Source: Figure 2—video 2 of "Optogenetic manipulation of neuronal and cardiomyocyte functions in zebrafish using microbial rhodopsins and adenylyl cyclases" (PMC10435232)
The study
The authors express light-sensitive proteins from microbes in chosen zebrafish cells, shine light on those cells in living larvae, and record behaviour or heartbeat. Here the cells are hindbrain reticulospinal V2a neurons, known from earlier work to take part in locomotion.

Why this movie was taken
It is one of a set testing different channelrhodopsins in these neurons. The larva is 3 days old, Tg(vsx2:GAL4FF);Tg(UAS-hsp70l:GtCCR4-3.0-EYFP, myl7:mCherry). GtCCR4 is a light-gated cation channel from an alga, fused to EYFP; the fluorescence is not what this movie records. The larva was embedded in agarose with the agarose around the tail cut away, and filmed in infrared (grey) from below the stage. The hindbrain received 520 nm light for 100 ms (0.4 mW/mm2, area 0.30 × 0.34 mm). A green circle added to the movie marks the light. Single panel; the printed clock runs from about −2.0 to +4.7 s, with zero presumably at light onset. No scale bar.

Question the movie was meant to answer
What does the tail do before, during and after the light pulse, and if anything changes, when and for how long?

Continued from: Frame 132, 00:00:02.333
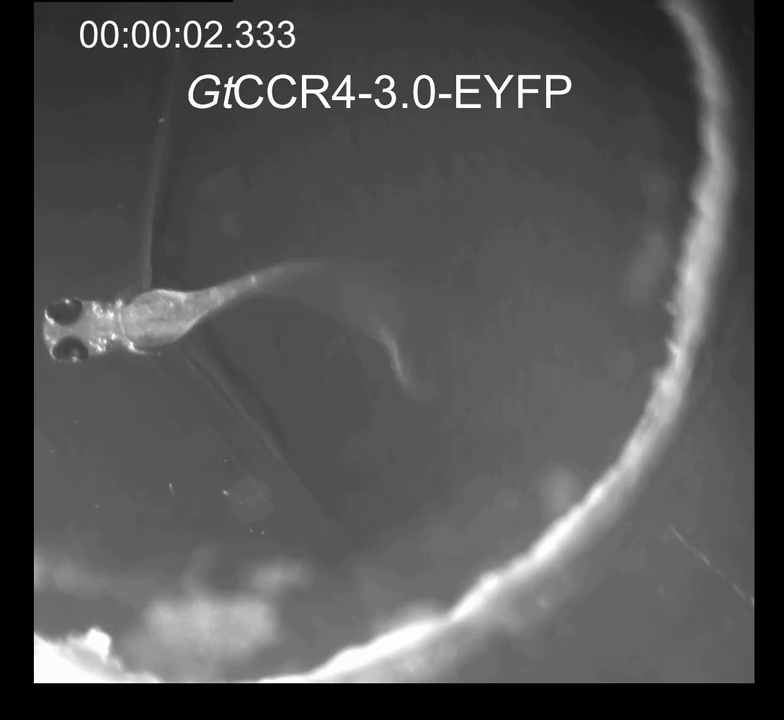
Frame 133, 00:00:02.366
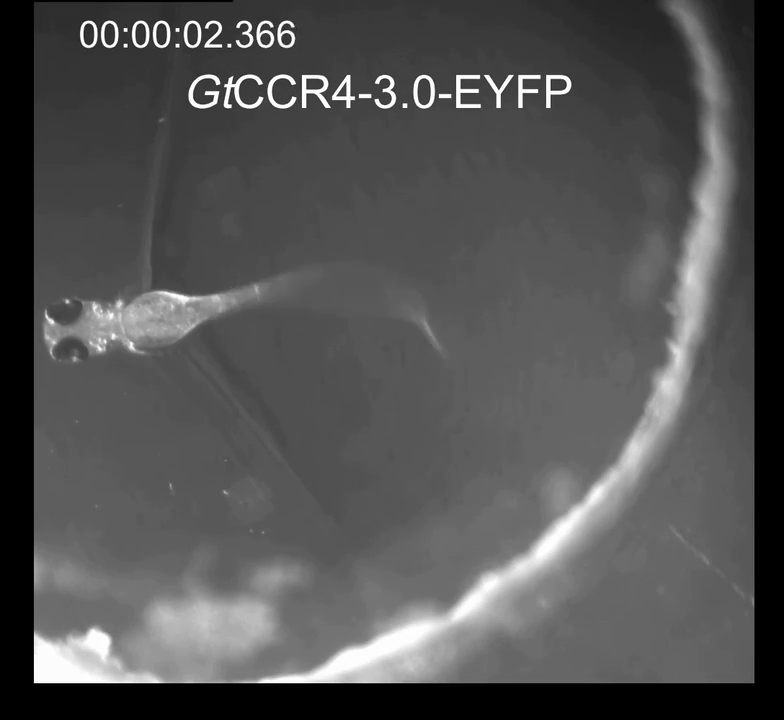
The larva's spinal motor circuit is still driving the tail, but the bend is shallower than one frame ago. The tail end stays on the same side yet lies closer to the body axis and reaches farther back, and the opposite tilt of the base has eased to about 11 degrees from rest. The same-side muscle is probably relaxing, or the opposite side is beginning to pull.

The middle of the tail is smeared into a broad band, so it swept a wide arc within one exposure. That fits rapid beating better than a slow relaxation from a single bend. Larval tail beats at 20 to 40 Hz (PMC7029186) bracket this frame rate, so the camera could catch similar phases each time, which would explain why the tip has been on one side in all three moving frames. Left-right alternation is still inferred rather than seen.

Movement has now lasted at least 66 ms, which fits swimming; its trigger remains open.

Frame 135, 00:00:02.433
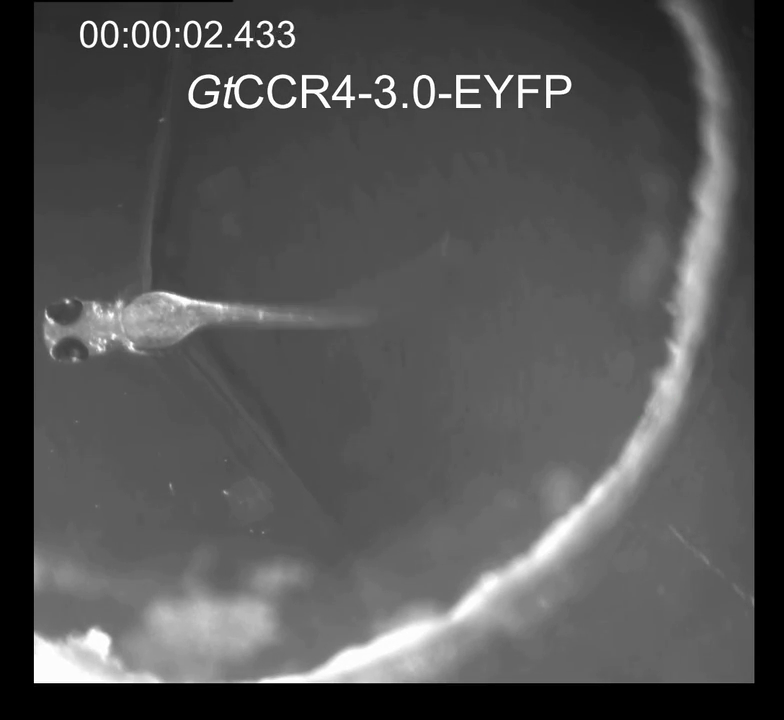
The larva's spinal motor circuit is now bending the tail to both sides, which is the first direct evidence of left-right movement in this bout. At 2.400 s the tail keeps nearly the same bend as at 2.366 s, but by 2.433 s the whole pattern has reversed: the base has swung from about 10 degrees on one side of its resting line to about 10 degrees on the other, while the faint tip has crossed to the side the base has just left. Elastic recoil could return a bent tail toward its resting line, but a near mirror-image bend makes active contraction of the other side more likely, probably from alternating motor neuron bursts shaped by crossed inhibition.

The similar shapes at 2.366 and 2.400 s, both with the mid-tail smeared, fit beating close to the frame rate. The changed phase afterwards may mean the rhythm has shifted or slowed, but this sampling cannot give a beat frequency.

Movement has now lasted at least 133 ms, strengthening the swimming reading. The alternation says nothing new about what triggered it.

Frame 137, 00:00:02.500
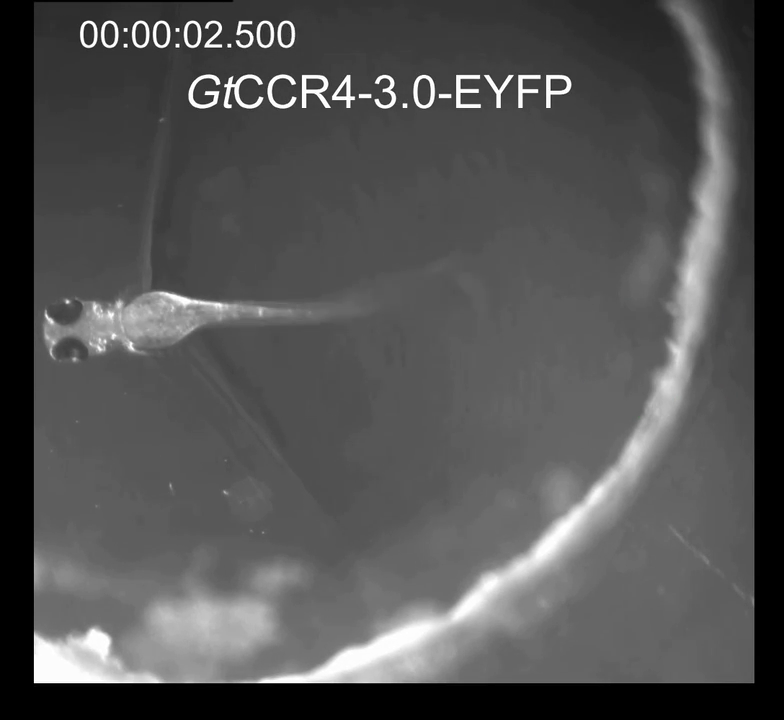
The larva's spinal motor circuit is still driving the tail, with base and rear tail on opposite sides of the resting line. At 2.466 s the tail beyond its base is only a faint blur toward the side it crossed to in the last note. By 2.500 s it can be followed rising past the resting line to that side, with a faint end that appears to hook back across to the first side. This supports the crossing, which had rested on a faint tip alone.

Bends of opposite sign along one tail are what a wave of muscle contraction passing from head to tail would produce, as in larval swimming. Spinal circuits probably set this delay between segments, although water drag on the passive fin could also make the end trail. The hook could instead be two tail positions blurred into one exposure.

The base is still held about 7 degrees across its resting line, easing slowly, so the front of the tail is no longer making the large swings of the first frames. Movement has now lasted at least 200 ms, and its cause remains unresolved.

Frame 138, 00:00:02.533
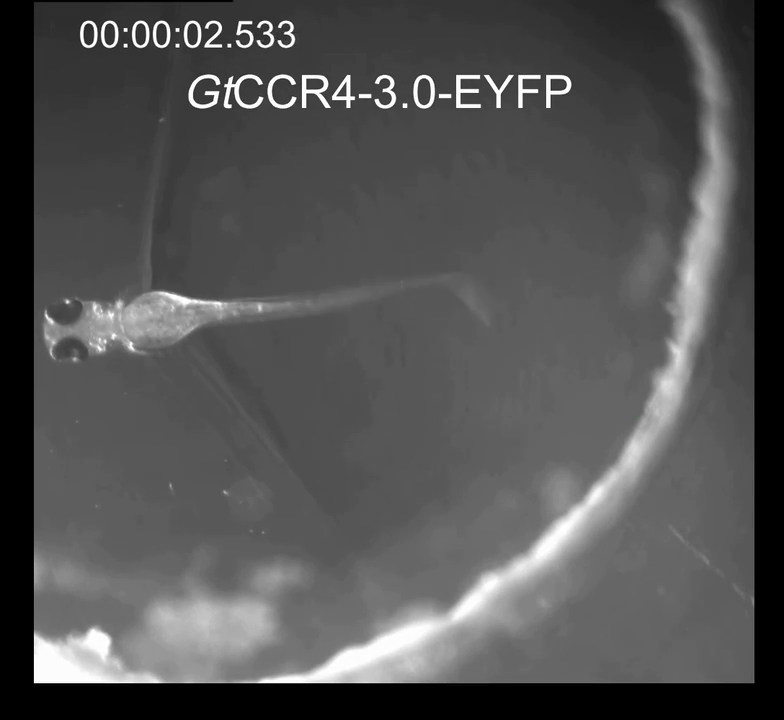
The larva's spinal motor circuit is still bending the tail, but the tail is moving more slowly, or is near a turning point of its swing. The mid-tail, blurred one frame ago, can now be followed as one gentle slope lying slightly to the first side of its resting line, so it has come back from the crossing. The end bends sharply beyond that, carrying the tip to the first side by roughly a tenth of a body length. The hook is therefore a real bend, and the two blurred positions I offered as an alternative in the last note now look unlikely.

A bend concentrated at the end while the base has almost straightened fits the last part of a contraction wave leaving the tail. However, the abrupt angle lies in the thin, flexible end, so water drag probably adds to it as the stiffer tail in front moves sideways.

The similar outline in the last two frames could mean slower beating as motor drive fades, or rapid beats sampled at similar phases. Movement has lasted at least 233 ms and has not ended, so waning of the bout remains a guess.

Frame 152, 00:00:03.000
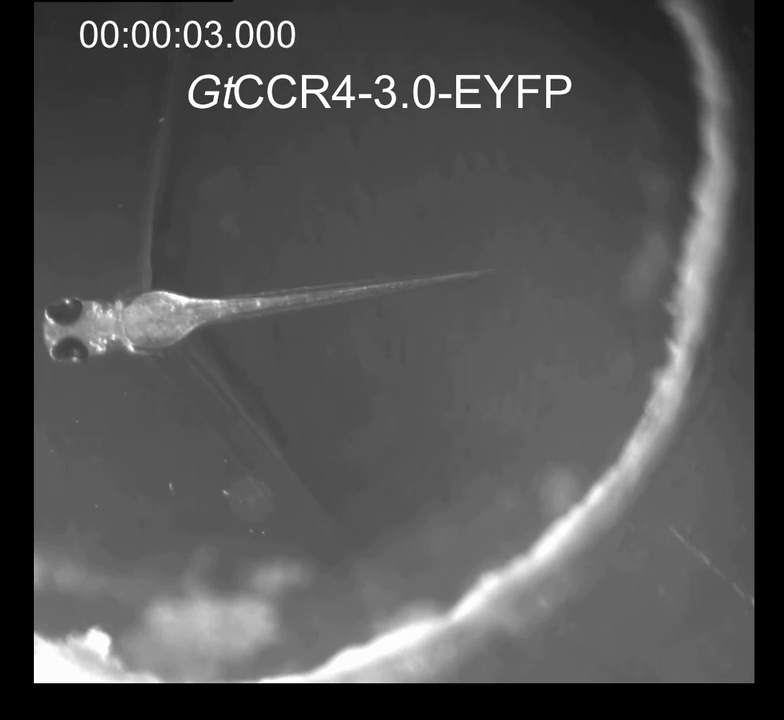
The larva's swim bout has ended. The tail was still hooked at 2.533 s, and by 2.566 s it lies sharp and straight behind the trunk. Movement therefore lasted between about 0.23 and 0.30 s. That is short for the swimming of a second or more usually described at 3 days, and closer to the brief bouts of larvae a day older (PMC7029186). The bout ended within 33 ms of its last visible bend, so it was probably waning by 2.533 s.

The straight tail does not land on its resting line. It stops about 2% of a body length to the first side and creeps back over the next 0.3 s without overshoot. Motor neuron bursts probably stopped on both sides, leaving body stiffness, heavily damped by water and tissue, to recentre the tail; slowly fading one-sided muscle tone would look the same. In other work, inhibiting hindbrain V2a neurons stops ongoing swimming (described in PMC6401594), so loss of their drive could have ended this bout; neither they nor spinal inhibition are recorded here.

Rest is then broken by a faint twitch: at 2.900 s the tail base shifts slightly, and the tail behind it swings steadily toward the other side, reaching its resting line at 3.000 s. This is far too small for swimming, but it follows the body from base to tip while head and dish stay still, so a weak motor output is probable. What triggered the bout 2.2 s after the light remains open.

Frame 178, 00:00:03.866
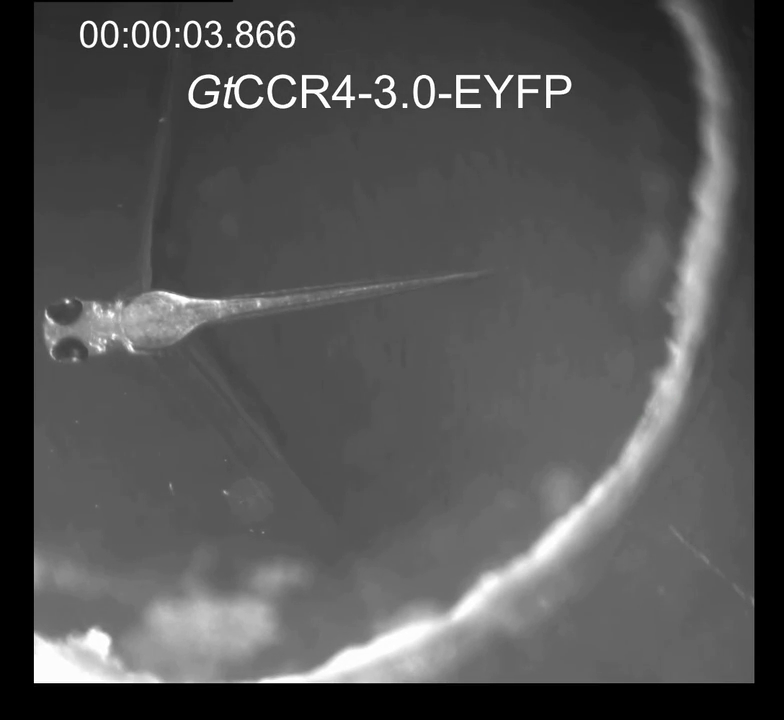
The larva completes its small tail twitch and returns to rest. Just after 3.000 s the tail passes its resting line and by 3.033 s lies about 0.4% of a body length on the side opposite the one it had been creeping back from. It then drifts back to the line by about 3.4 s. For the rest of this 0.87 s it stays within about 0.1% of body length of that line in every recorded frame, so no second bout occurs.

A base-first shift of this size probably reflects a brief, weak burst of motor neuron firing on one side, too little to start the alternating rhythm. The slow return resembles the damped recentring after the bout. Apart from this twitch the bout is so far an isolated event, and long gaps fit the infrequent swimming of larvae at this age (PMC7029186).

The twitch may be residual excitability after the bout, or an unrelated spontaneous discharge. A pulse that had left the V2a neurons or spinal network lastingly more excitable might have produced repeated bouts, and none is seen; one bout and one twitch are too few to settle the cause.

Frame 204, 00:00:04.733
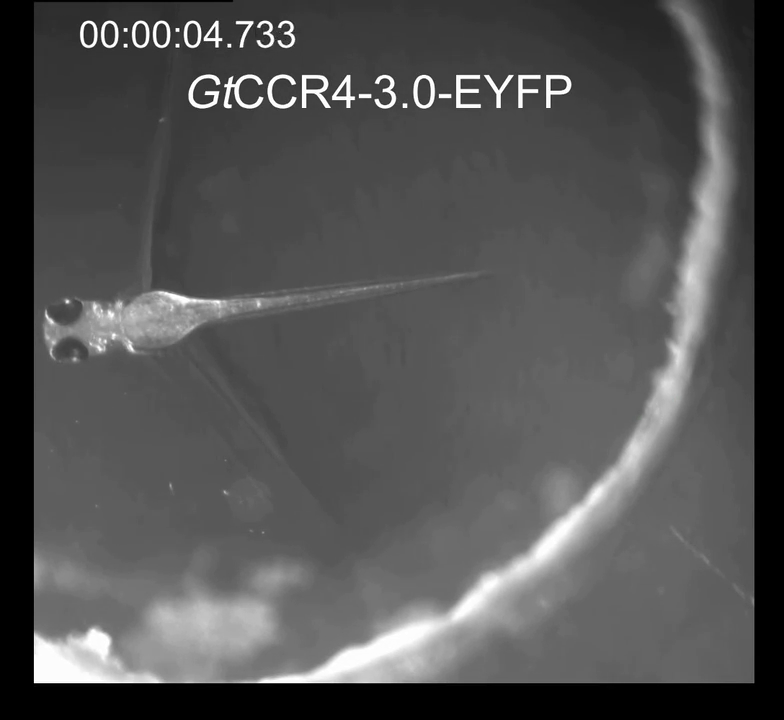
The larva's locomotor circuit stays at rest to the end of the recording: over this last 0.87 s the tail keeps the same nearly straight line from trunk to tip in every recorded frame. No second bout has followed in the 2.1 s since the first, only the faint twitch around 3.0 s.

Across about 6.75 s, the tail was still for 2.0 s before the light, during the 100 ms pulse and for about 2.2 s after it. It then swam once, for roughly 0.23 to 0.30 s, recentred slowly, twitched slightly and returned to rest. No prompt response to the light occurred, unlike larvae of this study with other channels, such as KnChR, CoChR or CrChR2, which moved within about 0.07 s of light onset. The late bout may be spontaneous or may be the end of a slow build-up started by GtCCR4 current in the V2a neurons; the movie cannot tell. The bout shows that the motor pathway works, but not how excitable it was during the pulse. Repeated trials with unlit controls and lit siblings lacking GtCCR4 would be needed to separate a delayed effect from chance.

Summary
Hindbrain reticulospinal V2a neurons are known from other work to excite spinal circuits whose motor neurons bend the tail from side to side. GtCCR4 should depolarise these neurons under 520 nm light, and the freed tail reports the motor output. The larva rested with a straight tail from −2.016 s to light onset. The marker was on from 0 to 0.100 s, and the tail kept its line throughout the pulse and up to 2.266 s. At 2.300 s the spinal circuit abruptly bent the tail. The bend deepened at 2.333 s, and by 2.433 s base and tip had both reversed sides. The tail was still hooked at 2.533 s but straight by 2.566 s, so the bout lasted about 0.23 to 0.30 s. The tail then recentred slowly from about 2% of a body length off its line, and a faint twitch followed from 2.900 s, settling by about 3.4 s. No second bout occurred up to 4.733 s. The pulse gave no prompt response; whether the late bout was spontaneous or a delayed effect of the light is unresolved. Neither V2a voltage nor spiking was recorded.

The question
The tail was still before and during the 100 ms pulse, then for about 2.2 s after it ended. It swam in one bout from 2.300 s, last seen bent at 2.533 s and straight by 2.566 s. After slow recentring and a twitch of under 1% of body length around 3.0 s, it rested to the end. The movie answers clearly what the tail did and when, within about 33 ms; only flicks shorter than the frame interval could hide. It answers only partly whether the light mattered. A latency of 2.3 s is far longer than GtCCR4 closing, about 37 ms in cultured cells (PMC10172181), so any effect must have been carried by network activity. Larvae of this study with KnChR, CoChR or CrChR2 moved within about 0.07 s of light onset, but another GtCCR4 larva first swam clearly at about 0.80 s, so late starts may be real. One trial cannot separate these readings.

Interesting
1. The bout began about 2.2 s after the light ended. It may be spontaneous, a slow network build-up or a sensory response to the light. In a similar preparation, siblings lacking the light-sensitive protein moved in about 9 to 15% of 8 s windows after 470 or 520 nm light (PMC10435233), so chance is possible but not the obvious favourite. Confidence in any cause is low. Repeated trials, with unlit controls and lit siblings lacking GtCCR4, would show whether bouts cluster at this delay.

2. The tail end appeared on one side from 2.300 to 2.400 s, curling almost crosswise at 2.333 s, before base and tip swapped sides. The bout may have started with a turn-like or struggling bias, or the camera may have caught similar phases of fast beats. Confidence in any bias is low. Filming at 500 frames per second or more, with motor nerve recordings from both sides, would separate these.

3. The tail went from sharply hooked to straight within 33 ms, yet needed about 0.3 s to creep most of the way back to its resting line. The rhythm probably stopped at once, leaving damped elastic recentring or fading one-sided muscle tone. A faint base-first twitch around 3.0 s suggests a weak motor discharge that failed to start a second bout. The stop, creep and twitch are clear, but their causes are uncertain. Fast filming, with calcium or voltage imaging of V2a and motor neurons as bouts end, could test this.

